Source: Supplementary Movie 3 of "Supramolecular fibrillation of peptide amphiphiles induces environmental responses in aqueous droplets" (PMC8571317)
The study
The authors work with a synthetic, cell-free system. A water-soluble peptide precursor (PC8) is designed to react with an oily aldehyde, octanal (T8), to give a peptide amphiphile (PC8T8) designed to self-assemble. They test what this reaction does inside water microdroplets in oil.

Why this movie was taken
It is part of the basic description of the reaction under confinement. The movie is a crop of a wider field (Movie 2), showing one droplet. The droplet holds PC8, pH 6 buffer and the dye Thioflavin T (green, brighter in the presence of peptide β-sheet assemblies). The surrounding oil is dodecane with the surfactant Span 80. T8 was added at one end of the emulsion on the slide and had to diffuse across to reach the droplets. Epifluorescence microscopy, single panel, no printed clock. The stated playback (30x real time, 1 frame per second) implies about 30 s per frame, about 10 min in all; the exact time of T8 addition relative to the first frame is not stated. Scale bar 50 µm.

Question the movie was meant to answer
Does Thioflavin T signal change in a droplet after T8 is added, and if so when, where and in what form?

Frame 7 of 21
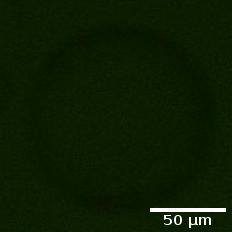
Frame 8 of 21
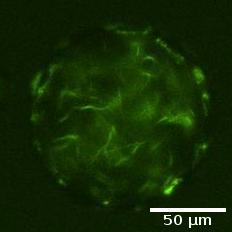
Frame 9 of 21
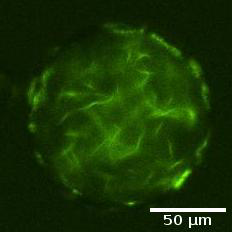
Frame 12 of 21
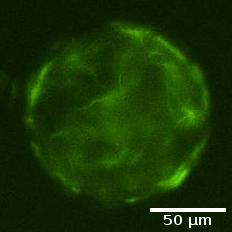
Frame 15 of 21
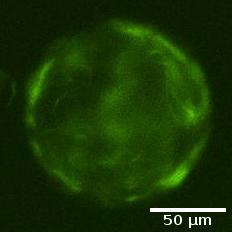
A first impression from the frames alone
Sharp interior fibres are transient while surface assemblies persist, and a global loss of focus does not readily explain it. Seen: distinct strands are most numerous in frames 8-10, then largely give way to haze by frame 15, while boundary arcs persist and become smoother. The star-shaped focus still shows fine rays late in the movie, so at least its depth remains resolved. Inference: fibres may adsorb to the Span 80-coated surface, bundle into an unresolved network, or feed more stable surface assemblies by exchange of PC8T8. A first-formed population replaced by a surface population would be a kinetic pathway rather than simple growth. Bleaching of thin strands and fibres moving to other depths remain possible.

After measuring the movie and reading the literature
Sharp interior fibres blur as edge signal builds
Peptide fibres appear throughout water droplets and then lose their sharp strands within a few minutes, while in the featured droplet the glow shifts from the middle to the edge, as the authors already describe and plot.

Two limits come first. Individual fibres cannot be followed across 30 s gaps, and wide-field imaging overlays the droplet's upper and lower surfaces on its interior. The cause of the change is therefore inferred.

The observation itself is real. In the featured droplet, interior fine contrast peaks in frame 9 at 5.2 and falls to 2.7 by frame 15 and 2.3 by frame 21, against noise near 0.9. The area of sharp features falls from 9.6% to 1.2%. Rim signal rises from 18.5 to 33.1 while interior signal falls from 46 to 35; the two changes nearly cancel. Separate early arcs fill in, from 6 to 34 of 36 rim sectors.

I tracked droplets in the parent movie. Fine contrast fell after onset in 19 of 19 usable droplets, including the featured one, and rim-to-interior ratio rose in 16 of 19. However, interior signal fell while rim signal rose in only 7 of 19; in the other 12 the interior mean rose. Many droplets gather fibres into one-sided caps. So blurring of strands is general on this slide, while a clean interior-to-edge swap is not.

Global defocus is unlikely: late-reacting droplets are sharp when the featured droplet is already hazy, then blur in turn. Bleaching is unlikely because the featured droplet's total signal is steady and its rim brightens. The reader's argument that the star stays resolved is weak, since it loses about half its fine contrast.

For the featured droplet I favour bundling and relocation to the cortex, about 0.7. Interior texture moves outward by about one pixel per step in frames 9-11, although the displacements scatter and frames 8-9 are unusable. End-state confocal slices show bright shells. Dissolution with regrowth at the surface remains possible, about 0.15. In some neighbours, continued growth into an unresolved network may matter more.

The source paper already reports this. It says fibres reorganise from core to cortex, citing this movie, with edge emission rising at the centre's expense. Figure 2e-f shows the same droplet changing from strands to haze; Supplementary Figure 5 plots it; Supplementary Figure 12 shows progressive bundling. Cortical peptide fibres in droplets are also known from PMC11322001, and interfacial nucleation against adsorption is discussed in PMC12934255. In Movie 6b some droplets keep sharp fibres to the end, so the form varies. What remains is a refinement: strand sharpness, a whole-rim budget and a droplet count. Interest is low.

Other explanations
1. Dissolution of interior fibres and regrowth at the surface by monomer exchange (the reader's kinetic pathway). Compatible with the equal swap; outward motion and visible gathering favour movement but do not exclude it. The paper says the oxime bond is stable, which does not settle fibre exchange. About 0.15.

2. Continued growth and bundling into an unresolved network with little net transport. Favoured by rising interior and total signal in 12 of 19 neighbours; against it in the featured droplet, where interior mean falls. About 0.1 for the featured droplet, higher for some neighbours.

3. Global focus shift. Against: five droplets peaking at f12-14 are sharp in frames when the featured droplet has already blurred, and then blur after their own onset (median 0.64 of peak; 11 early droplets 0.50). About 0.02. Local change of depth within a droplet is not excluded and is part of movement to a curved surface.

4. Photobleaching. Against: featured-droplet signal is within about 5% from f9 to f21 and the rim brightens. No light-dose test exists. About 0.03.

5. Saturation, splice or noise: maximum 247 after onset and falling, flat background. Rejected.

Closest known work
PMC8571317 (opened, source) is nearest: same droplet, same event, same interpretation. What is left: a strand-sharpness measure, a whole-rim budget and a count across droplets, which refine the description rather than add a phenomenon.
PMC11322001 (opened, passages): peptide fibres without DNA crosslinks sit at the oil-water interface in droplets, crosslinked bundles in the lumen. Same cortical localisation; the passages read do not show an interior-to-cortex time course.
PMC12934255 (opened, passages): FFM peptide coacervates near the interface seed fibres; interfacial nucleation is weighed against bulk nucleation plus adsorption. Same question, different sequence.
PMC8196065 (search result only, not opened): DNA nanotubes in droplets.

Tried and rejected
A check: mask covered the whole frame; replaced by a check. Checks (per-droplet part) and 37: circles were about 33 px too low because the sheet titles offset the coordinates; their droplet numbers are withdrawn, including the early and late figures in my first draft. A check corrects this, with overlays checked by eye; droplet M was lost and dropped. The optical flow in checks used the featured droplet and is unaffected; its f8-9 step is rejected because methods disagree. A check returned no output. Rejected as explanations: bleaching, global defocus, saturation.

